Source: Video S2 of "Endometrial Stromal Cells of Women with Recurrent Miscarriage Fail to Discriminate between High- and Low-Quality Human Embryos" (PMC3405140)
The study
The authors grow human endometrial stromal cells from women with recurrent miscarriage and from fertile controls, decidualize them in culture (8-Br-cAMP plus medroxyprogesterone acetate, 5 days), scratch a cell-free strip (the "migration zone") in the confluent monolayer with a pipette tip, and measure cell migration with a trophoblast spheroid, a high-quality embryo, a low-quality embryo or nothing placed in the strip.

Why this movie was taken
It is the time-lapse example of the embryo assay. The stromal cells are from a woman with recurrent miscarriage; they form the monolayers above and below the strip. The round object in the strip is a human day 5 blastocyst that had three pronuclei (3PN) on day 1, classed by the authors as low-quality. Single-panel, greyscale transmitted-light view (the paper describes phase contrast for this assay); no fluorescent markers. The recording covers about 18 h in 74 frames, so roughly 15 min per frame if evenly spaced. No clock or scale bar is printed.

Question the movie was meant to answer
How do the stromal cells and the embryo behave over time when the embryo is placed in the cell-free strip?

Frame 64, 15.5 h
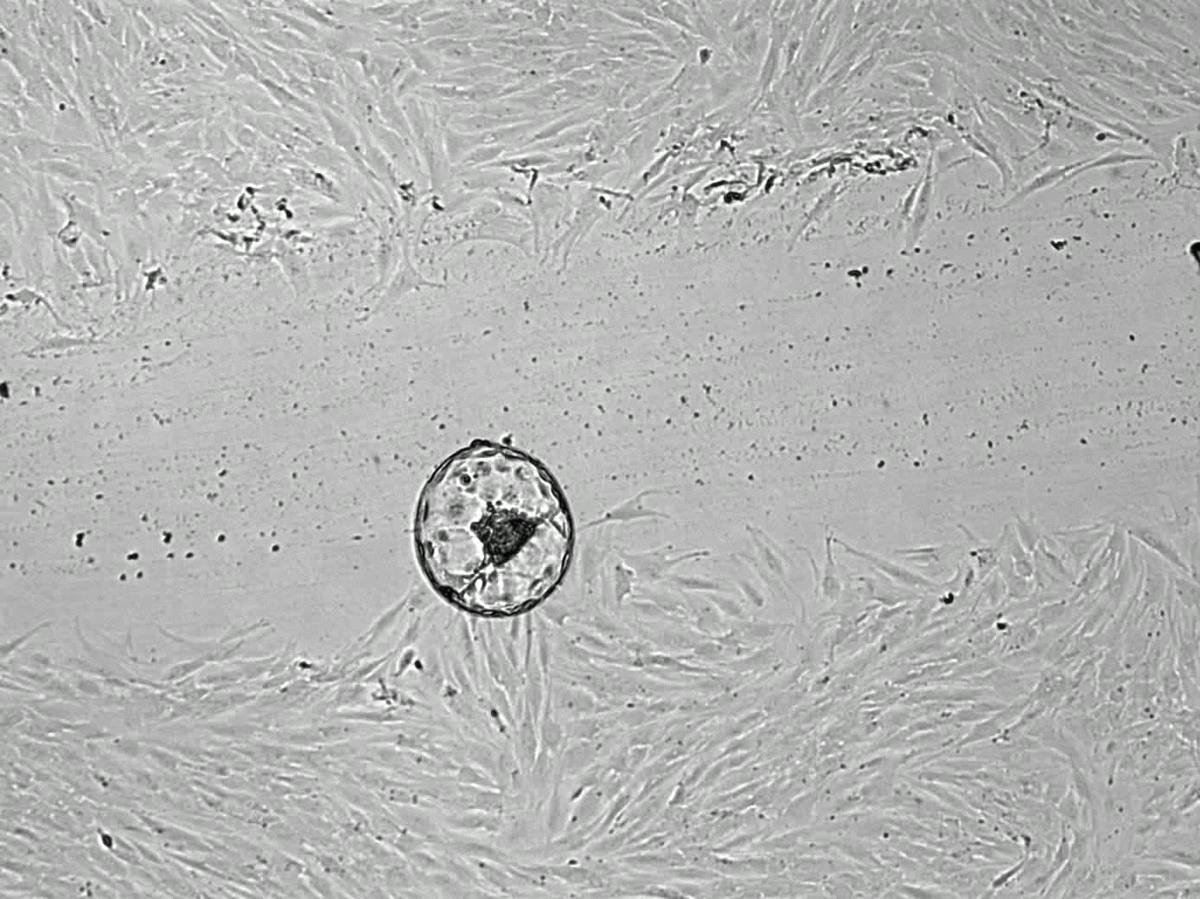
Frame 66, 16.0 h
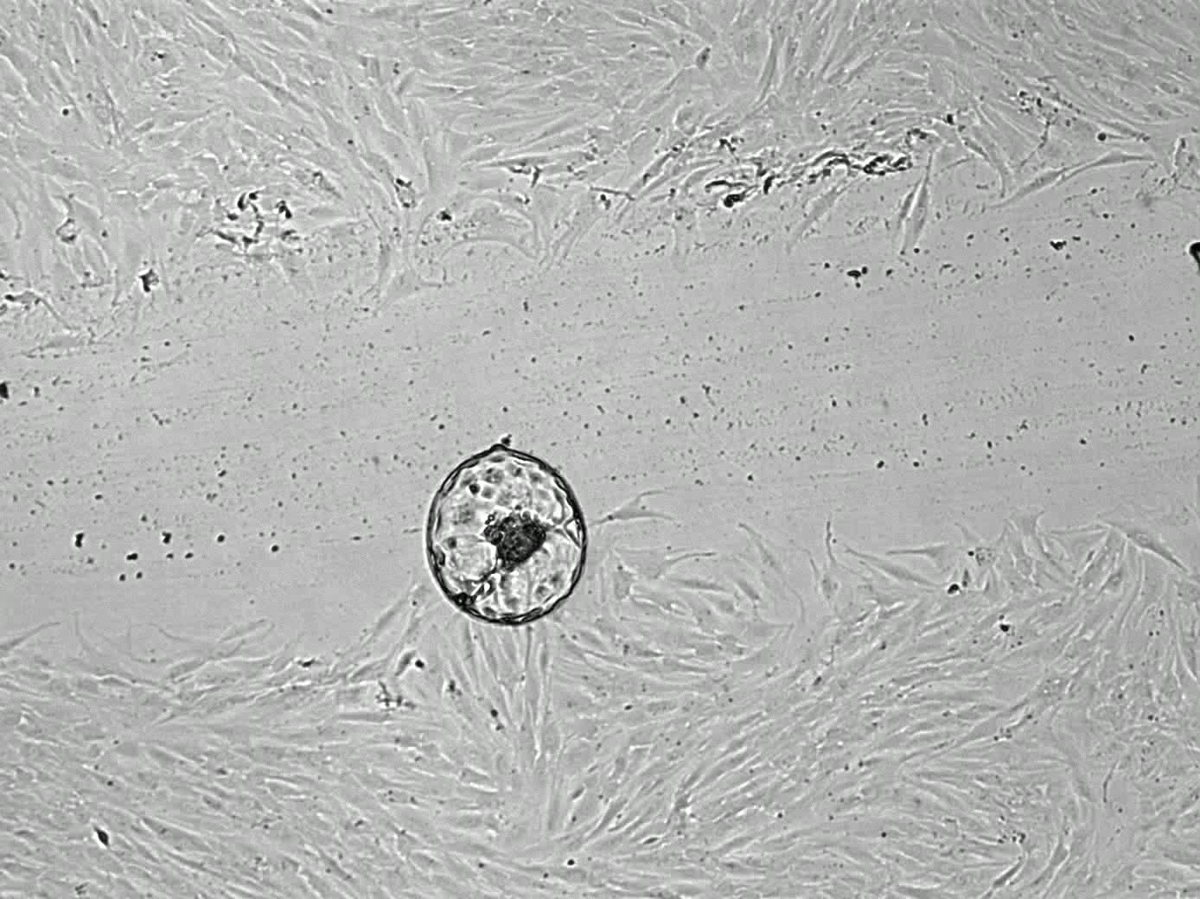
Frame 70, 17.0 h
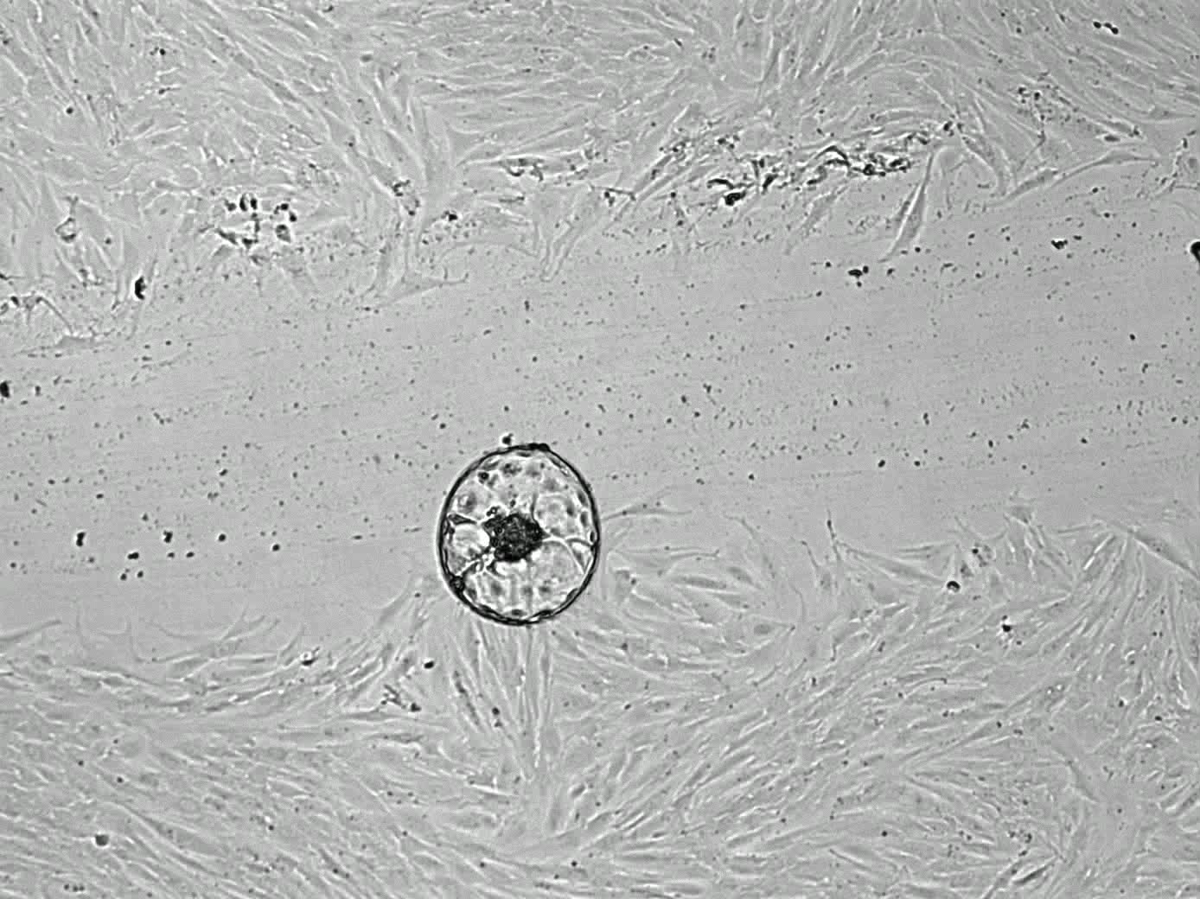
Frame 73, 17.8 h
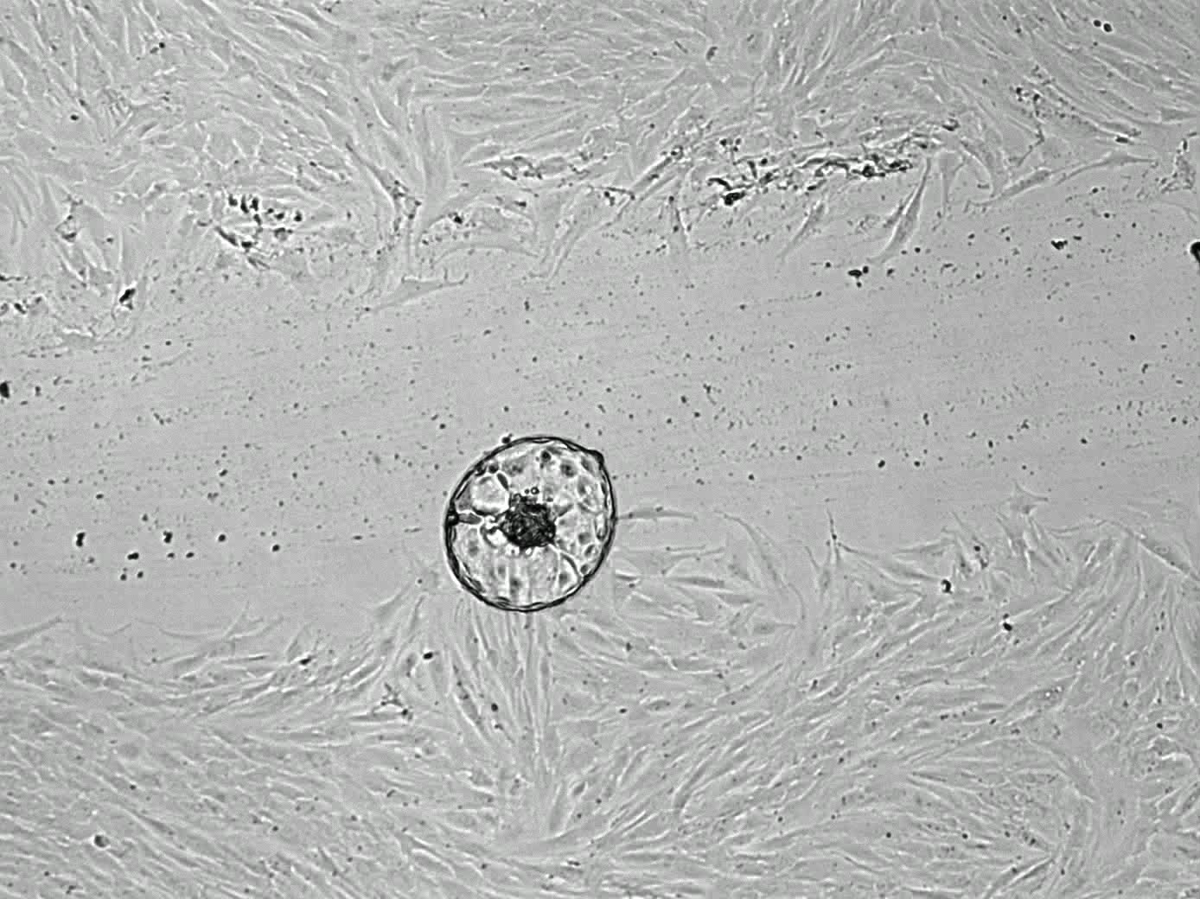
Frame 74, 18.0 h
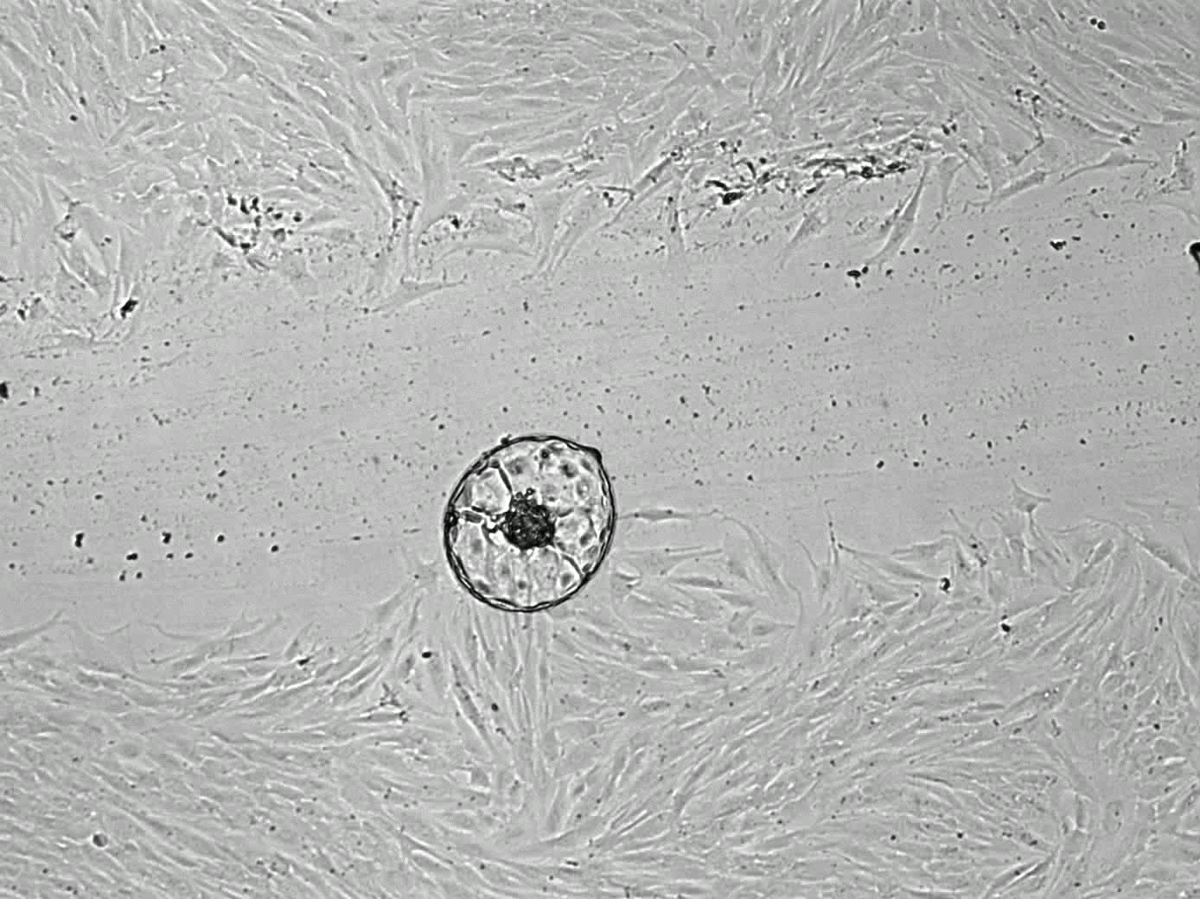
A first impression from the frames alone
The late spin has the sign expected from drag on the lower stromal edge, but looks too large for passive rolling along it. Seen: from about 12 to 15.3 h the rim bump keeps nearly the same angular position. It then swings by roughly 50-60 degrees by 17.8 h, mostly after 16.3 h, and stops in the last interval. The strands, dark wall cells and outline turn with it. The embryo also moves along the wound in the direction a wheel would roll on the lower stromal margin while turning this way. By my rough reading of the contact sheets, the travel from 16.3 to 17.8 h would give only about a quarter of the observed turn, and similar travel before 15.3 h gave almost none. Inference: simple friction with a stationary edge is insufficient. An off-centre pull, a push from advancing cells, release of a temporary tether, or a local current is needed.

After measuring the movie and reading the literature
Blastocyst spins more than rolling allows
In one recording of one human blastocyst beside a stromal cell sheet, a late turn of about 55 degrees is roughly three and a half times what rolling along the sheet would give, so the embryo slips or pivots, and the movie cannot say what turns it.

This rests on one spin, in one embryo, in one movie. Tests of its cause (inert spheres, cell-free dishes, blocked myosin, side view) cannot be run here. Floating debris might have shown a current, but almost none is present late in the movie.

The spin is real. After removing small stage jitter, I segmented the blastocyst in all 74 frames and tracked its wall. From 16.0 to 17.8 h it turned 55.5 degrees clockwise, then stopped. Imposed test rotations were recovered exactly. The rim bump turned 50 degrees, the strand anchor 57.5 and the outline about 49.

A wheel of this size travelling 23.6 pixels along the lower margin should turn 15.8 degrees, so the embryo turned 3.5 times too far. Counting its whole path as rolling gives only 30.8 degrees. Five of seven steps exceed rolling in any direction; two do not. Stroma just below moved 3 pixels or less sideways, against 59 pixels of slip.

Some results cut the other way. Within the spin the direction fits rolling in 4 of 5 informative steps, so the sign alone agrees with edge drag. Earlier it fits in only 8 of 27. Turns larger than rolling also occur in 14 of 56 earlier steps, so slip is general and only the size of this spin stands out. The first reader's 'nearly still' period in fact contains a 22 degree counter-clockwise turn, partly while moving right.

Floor rolling would turn the embryo about a horizontal axis. The inner cell mass suggests some in certain intervals, not in others, and it cannot explain landmarks circling on the rim.

What supplied the torque is untested. The net pivot lies inside the footprint, 0.30 radii from the centre, which would suit uneven contacts beneath or beside the embryo. The leader cell's tail meets the right flank, but it did not hold one zona point: that point would have moved about 62 pixels down while the tail stayed. Brief tugs, a released tether or a current remain possible. The attached spheroid in Video S1 does not rotate, but that is no control for a free embryo.

The paper says the blastocyst 'rolls alongside' the monolayer and that most embryos do not. All five figures were opened and none shows rotation. Crawling cells moving passive cargo are known. What is left as new is modest: in this one embryo, 'rolling' is slipping rotation with sign reversals, cause unknown.

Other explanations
1. Passive no-slip rolling along the lower edge. For: rolling sign in 4 of 5 informative spin steps. Against: 3.5-fold excess turn; opposite sign in frames 57-63 and 31-39. About 0.03.

2. Rolling on the dish floor, an out-of-plane roll. For: inner-cell-mass shifts are weakly anticorrelated with travel (r -0.37 to -0.39 from overlapping windows, so p values are optimistic; slope about -0.2), and some intervals match: 66-71 predicted -14, observed -12 deg. Against: 57-66 predicted -27, observed -2; whole spin 66-73 predicted -16, observed -3. Bump and anchor stay on the rim, so the spin is mainly about the vertical axis. Some floor rolling may coexist. About 0.05 as cause.

3. Steady pull by the leader cell's tail on one zona point for the whole spin. For: tail at the flank. Against: the zona point beside the tail at frame 66 would have moved about 62 px down by frame 73, while the tail tip stayed at the rim and rose by roughly 10 px, by eye. About 0.05. Brief or slipping tugs remain possible and belong with the best explanation.

4. Release of a tether or elastic unwinding. For: a slow 22 deg counter-clockwise turn came first, then bursts. Against: rebound 2.5 times the wind-up; no strand seen to break; the dark speck near the bump is fixed to the dish. About 0.15.

5. Local current, convection or vibration on a free embryo. For: it drifted about 40 px left in frames 2-10 with little stroma nearby; turns come in bursts. Against: only indirect, stage jitter and sharpness do not change. Flow is untestable. About 0.25.

6. Imaging artefact, splice or field rotation. Against: fixed debris moves 0 px, focus steady, three landmark types agree. Below 0.02.

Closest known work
Nearest: PMC3405140 (opened; source). Same movie and event, called rolling. Left as new: the turn is measured, exceeds rolling and reverses sign earlier.

PMC6364505 (opened passages): crawling Dictyostelium cells carry microparticles, and groups move cargo hundreds of micrometres across. Same: crawling adherent cells can move a passive object. Differs: amoebae, no embryo; no rotation in the passages returned.

PMC5949101 (opened passages): embryo-conditioned medium alters stromal migration; no embryo in the strip, no rotation in the passages returned.

PMC2858159 (opened passages): stromal cells as sensors of embryo quality; no embryo rotation in the passages returned.

PMC5335560 (not opened; search abstract only): eggs rotated by bound sperm, not by crawling stroma.

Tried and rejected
Stage drift, focus change and field rotation as sources: rejected. Opposite-moving stroma restoring no-slip: 3 px or less sideways against 59 px needed. The dark speck as tether: fixed to the dish, the bump passes it. One continuous pivot point: per-step pivots scatter from 0.1 to 0.7 R, so only the net pivot is quoted. Floating debris as flow tracer: too little present in frames 56-74. A tail held to one zona point: about 62 px mismatch. Early tracking (frames 1-8) and the core annulus are unreliable; no claim rests on them. Direct long-gap stroma matching gave unreliable jumps in low-correlation boxes, so summed single-frame steps were used. Literature search covered titles and abstracts of open papers only; Grewal 2008, cited by the source, was not found to open.

